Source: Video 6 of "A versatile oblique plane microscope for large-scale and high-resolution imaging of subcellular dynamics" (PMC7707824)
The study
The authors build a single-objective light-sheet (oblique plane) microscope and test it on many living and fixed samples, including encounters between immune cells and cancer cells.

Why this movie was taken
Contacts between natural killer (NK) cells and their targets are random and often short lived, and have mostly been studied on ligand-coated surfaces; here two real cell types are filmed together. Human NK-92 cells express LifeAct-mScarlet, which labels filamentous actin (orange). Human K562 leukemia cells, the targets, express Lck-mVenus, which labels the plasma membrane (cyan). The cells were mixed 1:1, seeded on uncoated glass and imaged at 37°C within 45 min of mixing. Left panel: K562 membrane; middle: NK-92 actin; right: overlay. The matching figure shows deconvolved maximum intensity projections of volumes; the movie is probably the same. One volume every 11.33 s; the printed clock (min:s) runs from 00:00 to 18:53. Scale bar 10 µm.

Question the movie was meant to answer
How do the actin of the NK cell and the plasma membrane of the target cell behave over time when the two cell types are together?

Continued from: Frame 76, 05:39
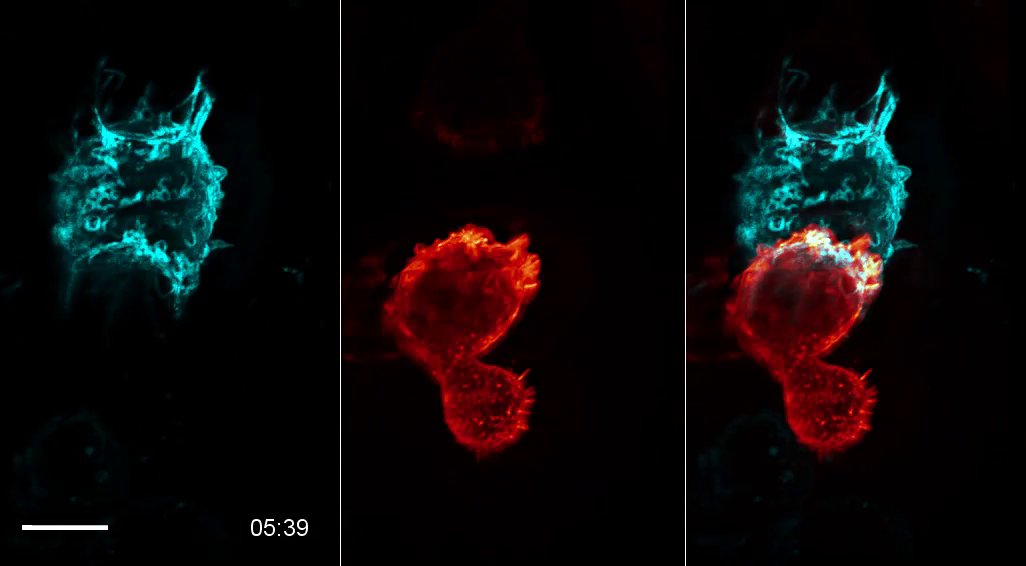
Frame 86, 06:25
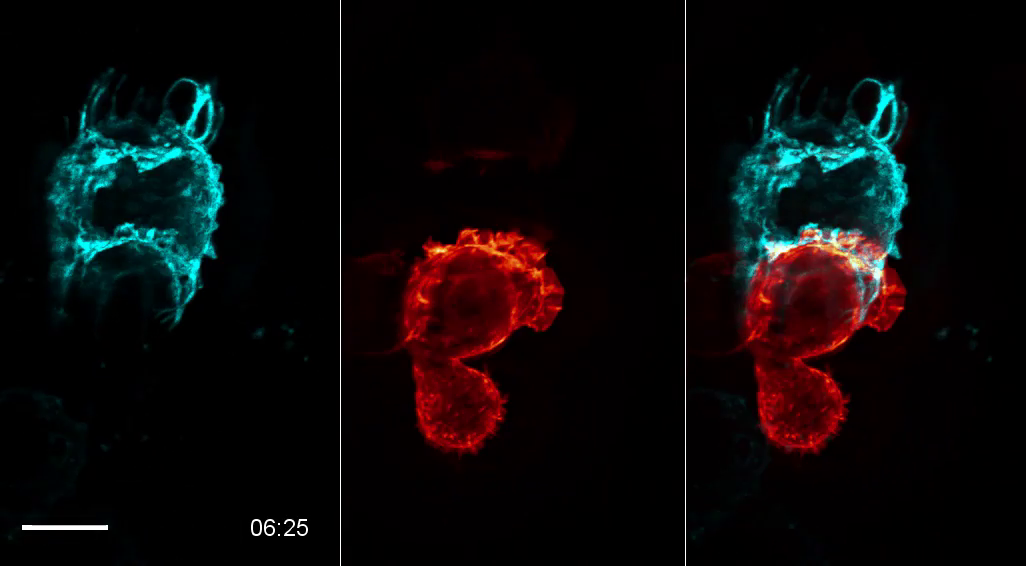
The NK cell now wraps its grip around the target's edge while the K562 cell cups its front. The K562 rim changes from a ragged arc to a deeper, smoother concavity, its membrane flanking the NK body on both sides, which strengthens the case for indentation. The NK front advances little. Instead, F-actin spreads into a ruffled fringe over the target, and from about 05:51 a thin F-actin sheet grows sideways, reaching 3–4 µm beyond one corner. It passes outside the K562 tongue there, perhaps sandwiching it. Branched actin assembly is the likely driver.

The K562 cell loses more central folds, leaving a smooth belt about 6–7 µm wide between two bands of folded membrane, one at each NK contact. Unfolding could supply membrane for the cups, though changed projection is possible. At the far pole LifeAct of the second NK cell now forms a streak along the folded band, and one K562 process opens into a loop about 4 µm across beside that cell's flank. The target is thus remodelled in much the same way by both partners.

The rear lobe swings about 3 µm sideways with its actin still continuous through the waist, so the main contact holds. The F-actin-poor centre of the body persists while the interface remains actin-rich.

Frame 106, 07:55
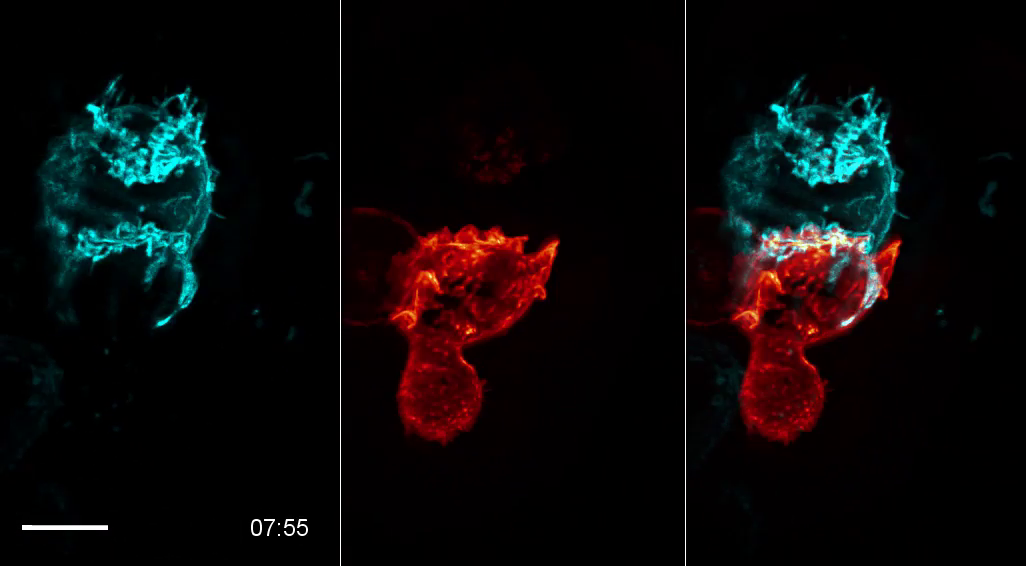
The NK cell keeps its grip but changes from pressing in as a rounded dome to holding a broad, flat, ruffled interface. It does not withdraw: its tip holds its depth while one shoulder catches up by 1–2 µm, so the front straightens and acquires small lobes and the curved K562 cup becomes a straight edge. The sideways actin sheet folds into ridges and then a pointed protrusion, possibly through bundling or retraction.

Mostly after 07:21, dark gaps open in the NK body's F-actin mesh while thick ridges form on its flank. Cortical contraction or local disassembly could explain both. The gaps lie mainly toward the waist, not at the interface, so they say nothing about secretion. The waist stays 6–7 µm wide with continuous actin, compatible with one cell and a trailing lobe.

The second NK cell meanwhile pushes deeper from the other pole. Its LifeAct breaks into clumps interleaved with worm-like K562 folds that spread toward the main contact, narrowing the smooth belt between the two contacts from about 6 to 3–4 µm. The far K562 loop shrinks into these folds. Actin-driven interdigitation or sliding over the target could produce them. Near the main contact, the K562 tongue curves around the NK flank, briefly showing two edges like a sheet, then condenses into a brighter band.

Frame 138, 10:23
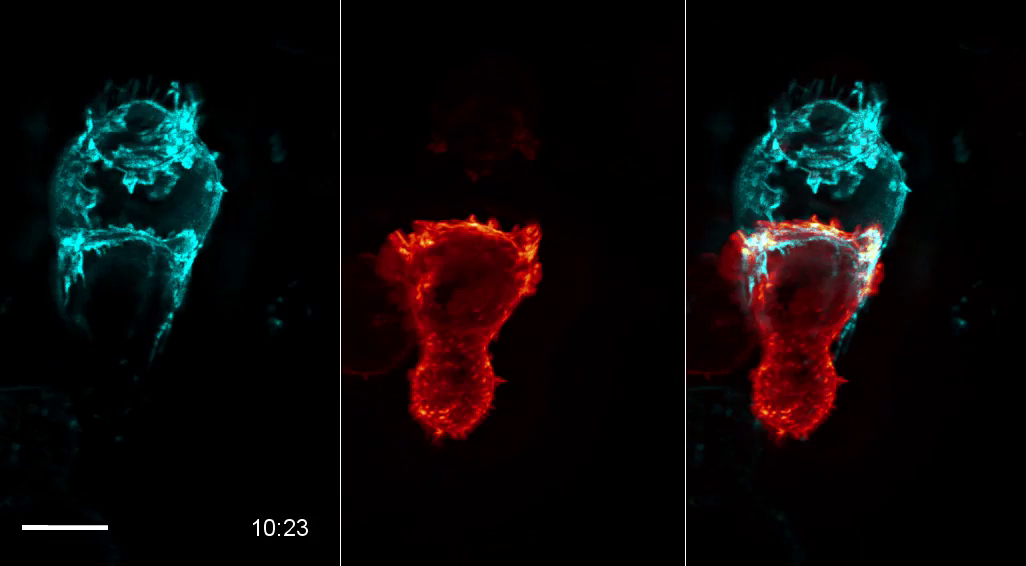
The NK cell presses on into the target and re-forms a smooth, actin-lined front. Its pointed side protrusion is drawn into the flank by about 09:03, while F-actin bursts into clumps along the interface. These then resolve into a smooth arc with dense corners, about 1 µm farther into the K562 cell. Adhesion and actin assembly at the contact edge could explain this pattern.

The second NK cell advances most of all around 09:03: its LifeAct-studded, fold-covered front comes within about 2 µm of an F-actin lobe of the first cell, so the two killers nearly meet across the target in projection. It then eases back, and its folds open into broader loops and a domed outline by 10:23, when about 3–4 µm separates the contacts. The K562 body either bulges in depth or lies partly under the NK cells.

The first NK body tapers into a funnel and its waist widens from about 6 to 8 µm with continuous F-actin, further favouring one cell with a trailing uropod. The body's gaps close early, then an F-actin-poor centre returns. Rounded bulges at both corners by 10:23 may be blebs or lamellae. The K562 rim smooths into an arch continuous with membrane along both NK flanks; one tongue lengthens to about 14 µm. Active wrapping or traction could stretch it. The target shows no evident collapse.

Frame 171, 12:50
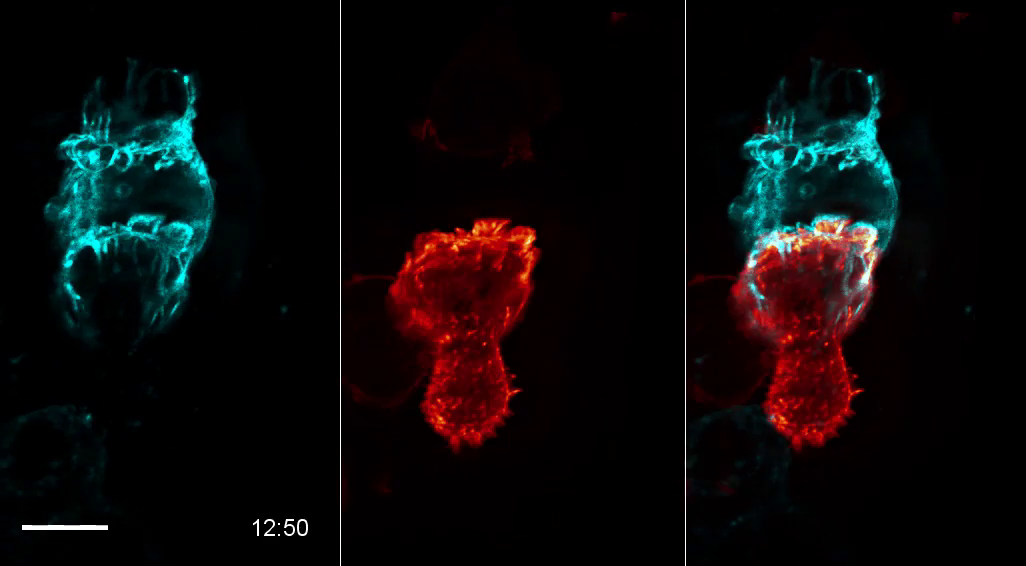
The NK cell switches from pressing with one smooth front to probing the target with several actin lobes. First, a fan of F-actin ribs sprouts from its flank, reaching about 4 µm outward by 11:08, then shrinks and is gone by 12:16. From about 11:31 the front itself breaks into F-actin-rich lobes 2–4 µm wide. K562 membrane outlines them, which suggests local indentation or interdigitation, though folds overlying ruffles would look similar. Branched actin assembly is the likely driver. The F-actin-poor centre partly fills in, so it was not a stable feature of the contact.

The K562 tongue shortens by about 5 µm, mostly by 10:45, probably retracting as tension falls; thinner membrane strands still clasp both NK flanks. At the opposite pole the second NK cell gives ground: the folds it carried withdraw, and the smooth belt between the contacts widens from about 3–4 to 5 µm. Its front becomes a nearly straight edge with F-actin concentrated at its corners. The K562 membrane along that edge forms rings and a ragged band, and processes up to about 7 µm still run along its flanks. Small blebs appear on the target's flank, but its outline persists, with no visible sign of lysis.

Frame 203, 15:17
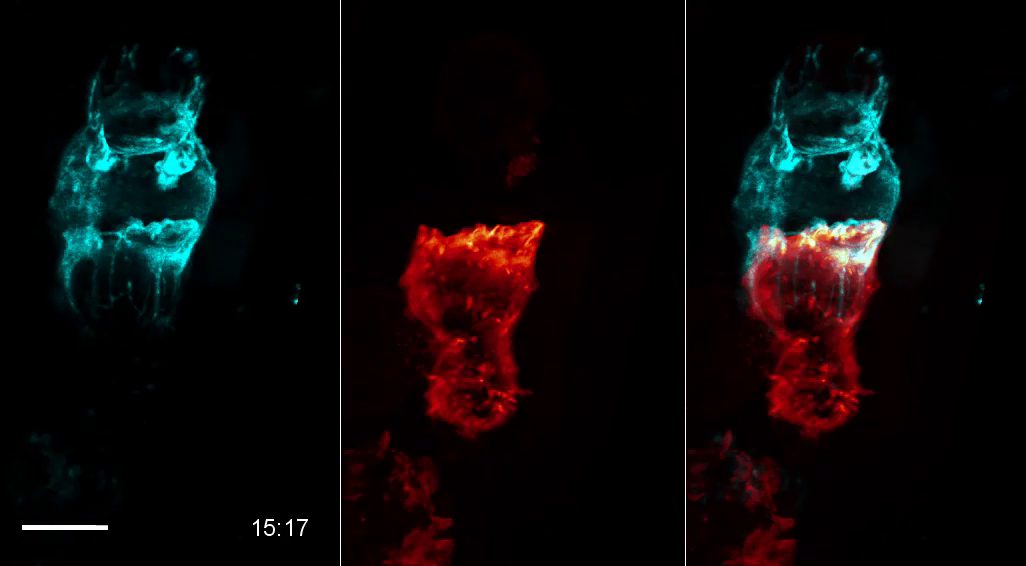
The NK cell holds its grip but recasts the front from separate lobes into one broad, nearly straight ruffled edge without advancing further. Its F-actin merges progressively and concentrates at one corner, where K562 membrane thickens into a folded sheet. Adhesion and branched actin assembly there are likely. A flank protrusion appears around 13:13 and is gone by about 14:21.

K562 membrane over the NK body resolves into several nearly parallel strands, some about 9 µm long. They could be stretched folds or adhesive tethers; membrane transfer is not shown. At the opposite pole the rings condense into two dense clumps joined by a taut arc, which marks the edge of the second NK contact. LifeAct fills only one clump although the membrane is bright in both, so this is NK actin rather than bleed-through, and that cell's grip now seems focused at one corner. The smooth belt between the two contacts widens to about 7 µm, so the second cell has eased back.

The first cell's rear lobe briefly shows an actin line across its waist at 13:13, reviving the two-cell possibility. Gaps then open in its actin mesh, and its puncta and spikes thin out, suggesting cortical remodelling. The target shows no obvious lysis.

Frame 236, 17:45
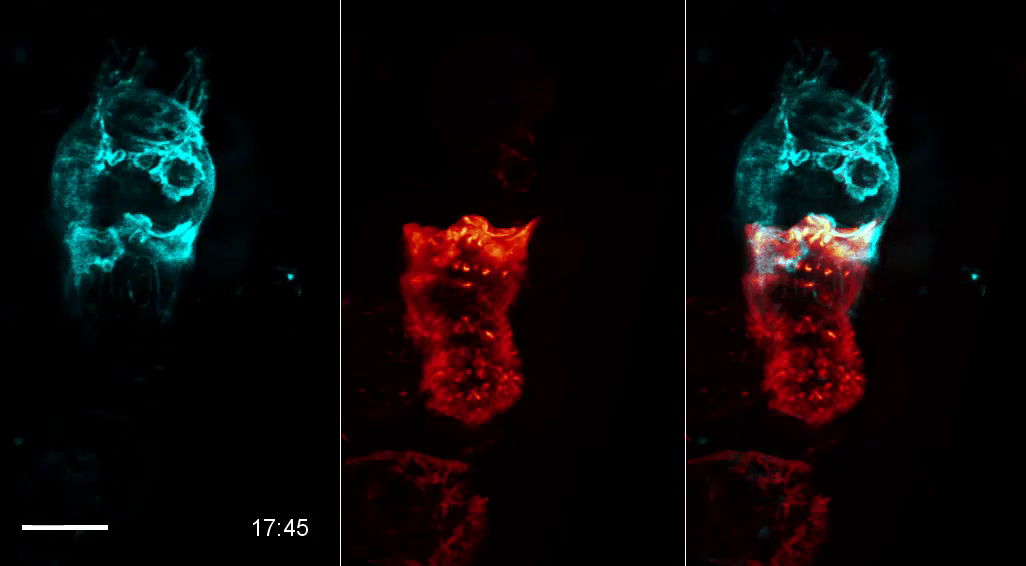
The NK cell still grips its target but concentrates its push at one point. By 16:25 a rounded F-actin lobe emerges from the nearly straight front. It grows to about 4 µm wide and bulges 1–2 µm into the K562 rim, which arches over it, suggesting local indentation by branched actin. One corner stays drawn into a spike, probably adhesion-anchored. A separate flank protrusion grows until about 16:25 and is withdrawn by 17:22, so only the target-facing lobe persists.

Bright F-actin puncta spread through the NK body and rear lobe, perhaps microvilli or endocytic foci; no stable synapse is evident. The waist widens to about 10 µm with continuous mesh, again favouring one cell.

The K562 strands over the NK body fade and shorten, leaving a membrane collar at the front, consistent with falling tension. At the opposite pole the clumps open into rings, the largest about 5 µm across. LifeAct traces that ring but not similarly bright membrane nearby, so the second NK cell probably pushes a rounded protrusion there that K562 membrane envelops. The smooth belt between the contacts shrinks again to about 4 µm, consistent with renewed advance from that side. The target's outline stays intact.

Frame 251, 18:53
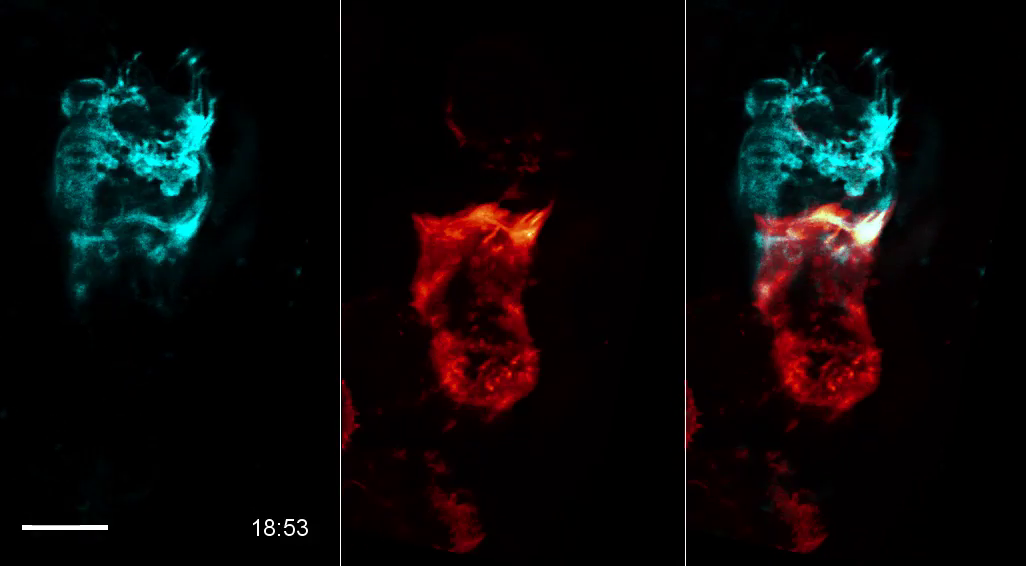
The NK cell ends the movie still attached, but it spreads its local push into a broader, corner-anchored grip. Its target-facing F-actin lobe flattens by about 18:07–18:19. The front becomes a low arch shifted about 1 µm toward the target, while F-actin thickens at the spiked corner where K562 membrane is also dense. Assembly and bundling around adhesions probably reinforce this corner. The NK body's bright puncta largely vanish by 18:19 and an F-actin-poor centre reopens, extending toward the waist. Cortical flow or disassembly could explain this; it lies behind the actin-rich interface and says nothing about secretion. The rear lobe swings about 2 µm with its lateral cortex still continuous.

The K562 collar draws into a smoother arc, leaving small ring-like profiles over the NK body. At the opposite pole the large ring collapses into dense folds and a bleb-like loop swells at the far corner by 18:41. The second NK cell remains engaged there: LifeAct fragments sit among the folds, a curved F-actin streak lines one side, and short F-actin spikes reach past the target's shoulder. The smooth belt between the two contacts narrows to about 3 µm. Seventeen minutes after first contact, the target is strongly remodelled at both poles but not visibly lysed.

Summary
An NK cell must adhere to a target before it can kill it, and actin assembly drives much of that grip. At 00:00 a bright NK-92 cell is about 5 µm from the K562 cell; it touches at about 01:30, with random exploration or drift as likely as directed sensing. A second, weakly labelled NK cell reaches the opposite pole between 01:53 and 02:15, so this becomes a two-killer encounter. The first foothold is narrow: an F-actin wedge at 02:27 that slips by 03:01. From 03:23 to 04:20 the grip widens to about 9 µm, and the K562 rim flattens at both poles while membrane processes grow along both NK cells. By 05:39–06:25 the target probably cups both. The first cell's front then flattens without withdrawing (07:55), presses on by 10:23, breaks into lobes (12:50), straightens (15:17), bulges (17:45) and ends corner-anchored (18:53). The second cell pushes deepest around 09:03, when the two contacts come within about 2 µm in projection; it eases back by 15:17 and advances again by 18:53. Adhesion, polymerization and contraction probably drive this. Granules and killing are unlabelled, and no lysis is visible.

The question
The movie answers it partly. NK actin stays dynamic during about 17 minutes of contact: a wedge (02:27), a broad front (04:20), an arc with dense corners (10:23) and a spiked corner (18:53). The interface stays F-actin-rich; since NK-92 cells can secrete granules through submicrometre gaps in synaptic actin (PMC3172191), this neither shows nor excludes a lytic synapse. The dim cell also concentrates F-actin at its contact. The target membrane goes from ruffled and round (00:00) to flattened (04:20), then cupped with tongues along NK flanks (10:23). Its central folds disappear by 06:25 as folded membrane gathers at the two contacts. Projection cannot fully separate indentation from overlap. With one target, at least two NK partners and no unengaged K562 control, the share of each partner, membrane transfer and killing remain unresolved.

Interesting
1. K562 membrane reaches along the flanks of both NK cells, one tongue spanning about 14 µm at 10:23 and shortening by 12:50. Its appearance at both contacts favours a contact response, but active wrapping and adhesive tethers under tension both fit, possibly as a prelude to trogocytosis (membrane capture by the NK cell). Test: label K562 actin, inhibit it in K562 alone, and track membrane after separation.

2. Two NK cells engage one target from opposite poles. LifeAct follows the second contact's advance and retreat, and bright K562 membrane carried no such signal before that cell arrived, so bleed-through does not explain it. In cytotoxic T cells, sublethal hits from several killers can add up to death of solid tumour cells, whereas B lymphoma cells were killed in a yes/no manner (PMC8410835); whether this matters for NK cells and K562 is open. Test: differently coloured NK cells, a calcium or death reporter in K562, and comparison of single with double contacts.

3. The bright NK cell's rear lobe follows the contact through a waist that widens from about 6 µm at 04:20 to 10 µm by 17:45. It is probably a trailing uropod, but an attached NK cell remains possible, since an actin line crosses the waist at 13:13. Test: a nuclear and membrane label, plus a centrosome or granule marker to show polarity.

